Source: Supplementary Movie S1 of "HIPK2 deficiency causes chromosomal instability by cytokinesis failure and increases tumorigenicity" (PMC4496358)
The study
The authors compare mouse embryo fibroblasts (MEFs) with and without the Hipk2 gene, both transformed by stable expression of the oncogenes E1A and Harvey-Ras. They follow cell division by live imaging and examine chromosome number and tumour growth.

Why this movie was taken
It is part of the basic description of division in these cells. If it is S1, it shows the Hipk2+/+ (wild-type for Hipk2) cells, the comparison for Hipk2-/- cells in other movies. The cells are an asynchronous polyclonal population at passage 3 after the stable lines were established. Single panel, greyscale differential interference contrast (DIC), 40x objective, 37°C and 5% CO2; there is no fluorescent marker. The printed clock runs from 0 to 100 min over 21 frames, about 5 min apart. A scale bar is drawn, but its length is not stated.

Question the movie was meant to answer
How do these transformed cells go through division, how long does cytokinesis take, and what is its outcome?

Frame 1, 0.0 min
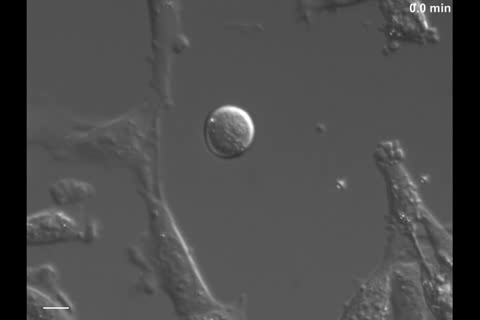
The fibroblast at the centre has most likely rounded up for mitosis, while its neighbours remain spread and elongated, as adherent interphase fibroblasts do. In mitosis, cells dismantle most of their adhesions, and cortical actomyosin tension together with osmotic pressure draws them into a sphere, giving the spindle room to align and separate the chromosomes. This cell's smooth, bleb-free outline argues against apoptosis, although a loosely attached cell could also look round. Its interior is granular with no clear nuclear boundary, but DIC shows refractive-index gradients rather than DNA, and I cannot make out a metaphase plate. With no furrow yet, it is probably between prometaphase and early anaphase.

The neighbour with a cluster of knobbly protrusions at its tip probably has an active, blebbing or ruffling edge.

E1A pushes these cells into the cycle by disabling Rb-family proteins, and oncogenic Ras sustains growth signalling. After anaphase, a RhoA-driven actomyosin ring should pinch the cell down to a midbody bridge, which must then be cut. In other cells, HIPK2 acts at that bridge, and its loss can cause cytokinesis failure and tetraploidy. If this is the wild-type movie, it tests whether division finishes normally when HIPK2 is present: two separate daughters, or one binucleate cell.

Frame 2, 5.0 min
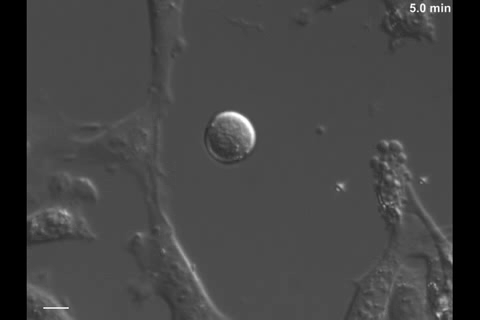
The central cell is still holding its mitotic sphere. Its outline stays smooth, with no elongation or furrow, and it shifts only slightly, as a weakly attached cell can. In other mammalian cells the furrow usually appears within minutes of anaphase onset, so early anaphase at 0 min now looks less likely. The cell is probably in prometaphase or metaphase, with the spindle checkpoint delaying separation until the chromosomes are attached, though DIC cannot show this here.

The neighbour with the knobbly tip changes much more. Round blebs now cover a compact, granular mass that tapers onto the spread region below and is also joined, on one side, to a long slender process leading to a cell body at the edge of the field. Whether it belongs to that cell or to the spread one is unclear. The round shapes favour blebbing over the ruffling I allowed earlier. Blebs form where actomyosin-driven pressure pushes the membrane away from a weakened cortex. This could be contractile, motile blebbing or early apoptosis, to which E1A sensitises cells. Blebs that retract would favour the first; lasting shrinkage or fragmentation, the second.

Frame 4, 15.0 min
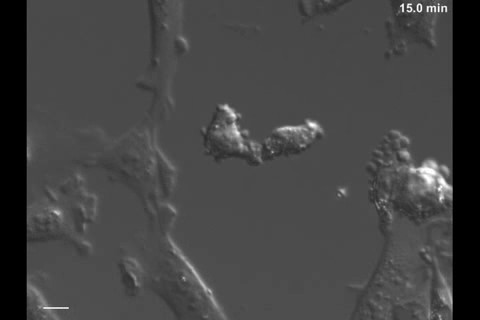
The central cell has passed from mitosis into cytokinesis, confirming that the sphere was mitotic. By 10 min a furrow had cut it to a narrow neck between two similar-sized lobes, so anaphase onset and most of the ingression fit within about 5 min. At 5 min it was therefore probably in late metaphase or at anaphase onset. A RhoA-driven actomyosin ring presumably closed the neck. Blebs cluster mainly on the outer side of one lobe at 10 min; in other cells, such polar blebs relieve pressure imbalance as the furrow ingresses (PMC8065111).

By 15 min both daughters are elongated, rough and blebby, probably beginning to re-adhere and pull apart. They still meet at a narrow junction, probably a midbody bridge; furrowing has succeeded, but abscission is not shown.

The knobbly mass now looks like the blebbing end of a neighbouring cell. At 10 min a thick, curved process runs from it to a bulky body at the edge of the field, and by 15 min that body lies rounded and blebbing against the mass, probably drawn up by contraction along the process. The blebs keep changing without fragmentation, which leans away from apoptosis but does not exclude it.

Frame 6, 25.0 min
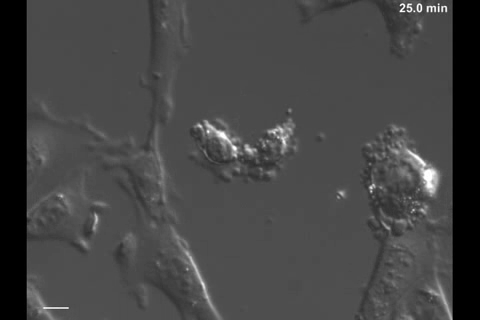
The two daughters are moving from furrow ingression into re-spreading while still joined. By 20 min one has put out a thin, curved, low-relief fold beside its body, probably a ruffling protrusion driven by Rac and actin; by 25 min thin, knobbly margins fringe both cells and the region between them. Blebbing persists, so cortical contraction is probably still competing with adhesion. An oval, bounded region in one daughter may be its re-forming nucleus, though DIC cannot confirm this. The junction remains narrow and granular, and the cells have not drawn apart, so abscission is unproven and regression is not evident.

A spread neighbour bulges with many blebs at 20 min and is smooth again by 25 min. Such rapid reversal shows that blebbing here need not mean death. The knobbly end and the body drawn up beside it have merged into one compact, blebbing mass, which fits a single cell contracting around its front, though overlap of two cells cannot be excluded. Its fate remains open.

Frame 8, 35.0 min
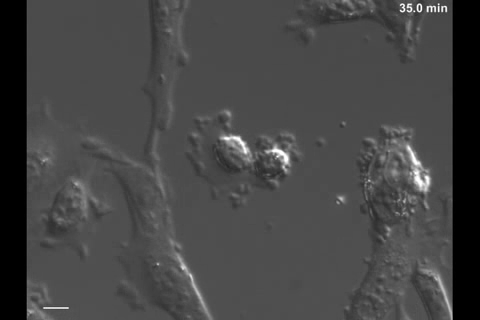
The daughters are now re-spreading in earnest, and unevenly. By 35 min one has a compact, oval body inside a wide ring of knobbly margin, with a nearly flat zone between; this zone is probably a thin lamella that Rac-driven actin is pushing outward, with blebs and ruffles confined to its rim. Its sister keeps its blebs close to a rounder body, so it is probably adhering more slowly. The two bodies have also moved closer together and now nearly touch, though a cleft still separates them. Cells tethered by a midbody bridge can drift together like this; early furrow regression would also bring them closer, but would erase the cleft. Abscission remains unproven.

The large blebbing mass has grown flatter and clearer inside, with a nucleus-like oval and a broad fringed apron at its free end. That favours a living, spreading cell over apoptosis. Meanwhile a spread neighbour on the opposite side has contracted to a compact body with short processes, probably by detaching its edges.

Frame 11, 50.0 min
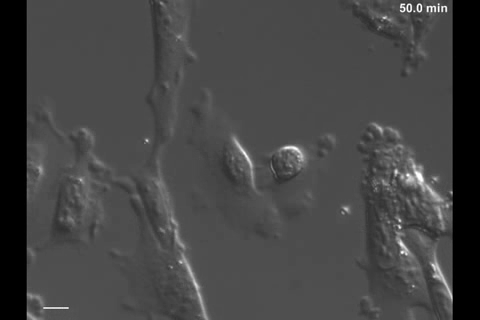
The daughters are shifting from blebbing to adhesion and beginning to draw apart, again unevenly. The earlier spreader loses nearly all its rim blebs and becomes a low, spindle-shaped body within a broad, faint lamella, as expected if cortical contractility falls and Rac-driven actin and new adhesions take over. Its sister pushes blebs outward at 40 min, then by 50 min has a smooth, round body, with faint flat material and a small bleb cluster beyond it. It probably sits thick above a thin margin, though it may have partly retracted.

The two bodies press closest at 40 min, with centres about 0.6 of the mother's diameter apart; by 50 min they are about 0.9 apart and the cleft is a clear gap, making furrow regression unlikely. A faint strand spans it, probably the midbody bridge or a retraction fibre, so abscission remains unproven about 40 min after furrowing.

The large blebbing mass flattens along its former stalk while a neighbour bulges and spreads against it; apoptosis now looks very unlikely. The contracted cell on the opposite side extends a process whose fan-shaped tip narrows within 5 min, so its retraction was temporary.

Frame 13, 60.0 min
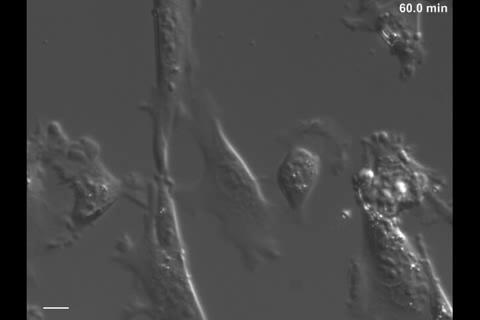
Both daughters are now taking on interphase fibroblast polarity. The slower sister flattens into a broad oval by 55 min, then by 60 min draws into a teardrop with a tapered tail and a wide, bleb-edged crescent beyond its blunt end. This probably reflects Rac-driven actin extending a lamella at the front while myosin narrows the rear, so any earlier retraction was temporary. The first spreader lengthens into a spindle within its lamella, which now reaches the tall neighbour around an oval opening.

The sisters lie almost edge to edge at 55 min as the second flattens, then are clearly apart at 60 min. A thin strand still projects from the first spreader's flank toward its sister, fading before it reaches her, at about the place where the strand crossed at 50 min. Two separate daughters are becoming likelier than one binucleate cell, but about 50 min after furrowing they may still be tethered, and abscission is not shown.

The neighbour beside the large cell contracts into a lumpy body overlapping it, apparently pulling away from its long process. The contracted cell on the opposite side spreads into a blebby fan.

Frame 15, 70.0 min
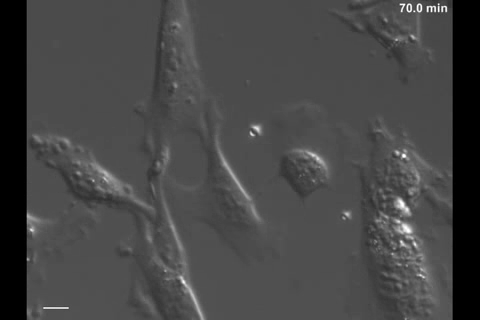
The daughters now pull like two independent, adherent cells, yet a fine tether still links them. At 65 min a faint strand crosses the whole gap, from the first spreader's flank to the slower sister's facing side, so the one projecting at 60 min had not ended. By 70 min the gap has widened by about a third and the strand is barely traceable, with a short spur at the sister's corner. It is probably a midbody bridge or retraction fibre being stretched as the cells crawl apart; in other fibroblasts, daughter traction is thought to thin the bridge (PMC9730121). Abscission is therefore still unproven about 60 min after furrowing.

The slower sister stretches its tail further by 65 min, then by 70 min has lost most of it, leaving a broad half-moon body with pointed corners behind a thin, fading lamella whose rim has lost most of its blebs. This fits myosin pulling the rear free while actin polymerisation holds the front out. Its body advances little so far.

The first spreader narrows into a spindle whose tapered end runs up to the widening lamella of the tall neighbour, though overlap is hard to separate from contact.

The lumpy neighbour re-flattens along the large cell, so its contraction was temporary. On the opposite side, the fan-shaped cell narrows into a spindle with a thick process.

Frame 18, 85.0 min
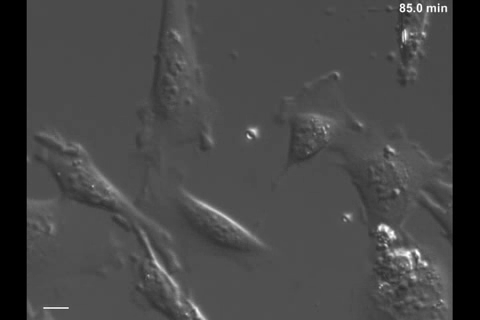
The strand between the sisters gives way, and they migrate apart as separate cells. By 75 min the middle of the gap is empty, with a short spur on the slower sister and faint relief on the first spreader's facing flank, so the visible tether was lost between 70 and 75 min, about 60 to 70 min after furrowing. Body-centre spacing grows from about 1.4 to 2.4 mother-cell diameters between 70 and 85 min. ESCRT-driven abscission could have cut the strand, or traction could have broken it, as migrating fibroblasts can do (PMC5823655); DIC cannot tell these apart, nor a bridge from a retraction fibre.

The slower sister's lamella rim thickens into a ruffle by 75 min, then its body advances into that lamella by 85 min, trailing a thin tail. Actin presumably holds the front while myosin pulls the body and rear forward. The tail leaves the side that faced the strand and fades out short of her sister, so it may be a remnant of the tether or a new retraction fibre.

The first spreader stays attached to the tall neighbour by a thin process at 75 min, then comes free by 80 min and swings into a new orientation. Contact inhibition of locomotion could explain this, but so could simple adhesion failure.

The two overlapping cells thin at their junction as one spreads a broad lamella up to the migrating sister's margin. A distant cell at the edge of the field abruptly contracts and blebs between 75 and 80 min; its fate is unclear.

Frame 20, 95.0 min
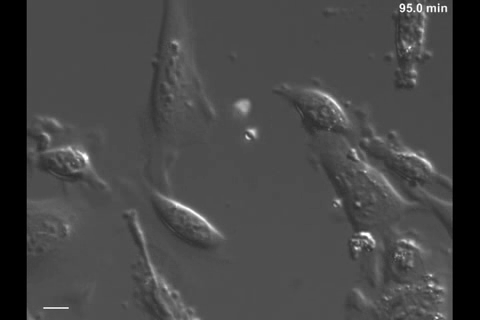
The sisters are now clearly independent. They move farther apart, and about 85 min after furrowing no strand joins them and neither furrow nor gap has reversed. The slower sister loses her tail by 90 min without visibly displacing the other cell, so the tail carried no lasting tether, whether it was a retraction fibre or a strand remnant; DIC still cannot show abscission itself.

Her body advances into the former lamella as that sheet collapses into narrow folds. By 95 min she has a new tapered process pointing away from the large neighbour, whose lamella reaches her rear. She is probably repolarising, perhaps through contact inhibition. Meanwhile another cell enters from the edge of the field along the large neighbour's far side, with a broad protrusion at its front by 90 min and blebs there by 95 min. The first spreader shifts the other way and again meets the tall neighbour's process, so its release was temporary.

On the opposite side, the thick process joined to the cell below appears to give way between 90 and 95 min, leaving two blunt ends with nothing visible between them. One body recoils and rounds, suggesting stored actomyosin tension and adhesion failure; I see no evidence that this is another division. The distant contracted cell still blebs, its fate unresolved.

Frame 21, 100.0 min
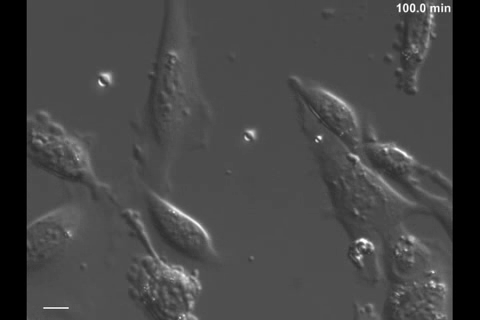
The division ends with two separate, adherent daughters, about 3.6 mother-cell diameters apart some 90 min after furrowing, with no regression. Furrowing took about 5 min; the last visible strand between them was lost about 60 to 70 min after it, but DIC shows neither the final cut nor chromosome number. This is the outcome expected if HIPK2 is present, though one division cannot establish its role.

The slower sister slides slightly back and lines up along the large neighbour, which now spreads partly under or beside her, and her tapered process shifts with her. That weakens my suggestion that contact inhibition was turning her away. The newly arrived cell also lies along the large neighbour and now comes close to the sister's rear end. The first spreader broadens slightly and tilts.

On the opposite side, a thin strand now joins the two bodies, so the thick process may have thinned beyond visibility rather than given way, or contact was renewed. The lower cell contracts abruptly into a heavily blebbed mass, probably through actomyosin contraction. Earlier blebbing here often reversed, so neither death nor mitosis can be assigned. The distant cell still blebs, unresolved.

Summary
A transformed fibroblast divides by giving up adhesion, cutting itself in two with cortical force, then rebuilding adhesion in each half. The mitotic cell stays a smooth sphere at 0 and 5 min, probably in prometaphase or metaphase. By 10 min a furrow, presumably closed by a RhoA-driven actomyosin ring, has reduced it to a narrow neck between similar-sized lobes. From 10 to about 35 min both daughters bleb strongly while beginning to re-adhere and stay joined or nearly touching; their bodies press closest at 40 min. One flattens within a broad lamella by 50 min while its sister is still round; the second flattens by 55 min. A faint strand spans the gap at 50 and 65 min, is barely traceable at 70 min and is broken by 75 min as the sisters crawl apart. By 85 min they are about 2.4 mother-cell diameters apart, and they remain separate at 100 min. This sequence fits falling cortical contractility as actin protrusion and adhesion take over. Neighbours repeatedly bleb, contract and re-spread, so blebbing alone does not signal death here.

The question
The movie answers partly. The outcome is clear for this one cell: it forms two separate, adherent daughters without furrow regression, supported by the frames at 10, 50, 75, 85 and 100 min. Furrow ingression is largely complete within one 5 min interval (5 to 10 min). From furrow to loss of the visible strand takes about 60 to 70 min. This is only an estimate of cytokinesis length, because the strand may be a midbody bridge or a retraction fibre, DIC can miss a thinner one, and the final cut is not seen. The paper's two Hipk2-/- movies look different: in one the daughters stay joined for about 5 h after furrowing before parting, and in the other a three-way division ends with lobes fused into one spread cell. That fits a role for HIPK2 in finishing cytokinesis, as reported elsewhere (PMC6021368, PMC6678495), but single cells give no failure rate, and chromosome number is invisible.

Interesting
1. The sisters spread unequally: at 50 min one is flat while the other is round. They may have inherited unequal adhesion or cortical tension, or met different substrate. The asymmetry is clear, its cause unknown. Tracking many sister pairs with paxillin and myosin reporters, on uniform micropatterns, would test this.

2. Neighbours not seen dividing bleb and recover, notably the large mass that blebs at 25 min and is spreading by 50 min. Oncogenic Ras and E1A may hold these cells near a switch between contractile and spread states. Reversibility is well supported, the oncogene link a guess. ROCK inhibition, untransformed MEFs and a caspase reporter would test it.

3. The strand between the sisters disappears just as they crawl apart, between 70 and 75 min. ESCRT machinery may have cut a bridge, or traction may have broken it, as other fibroblasts can do (PMC5823655). The timing is clear, the mechanism unknown. Membrane, tubulin and CHMP4B reporters, with softer substrates to lower traction, would separate the two and show whether it was a midbody bridge at all.

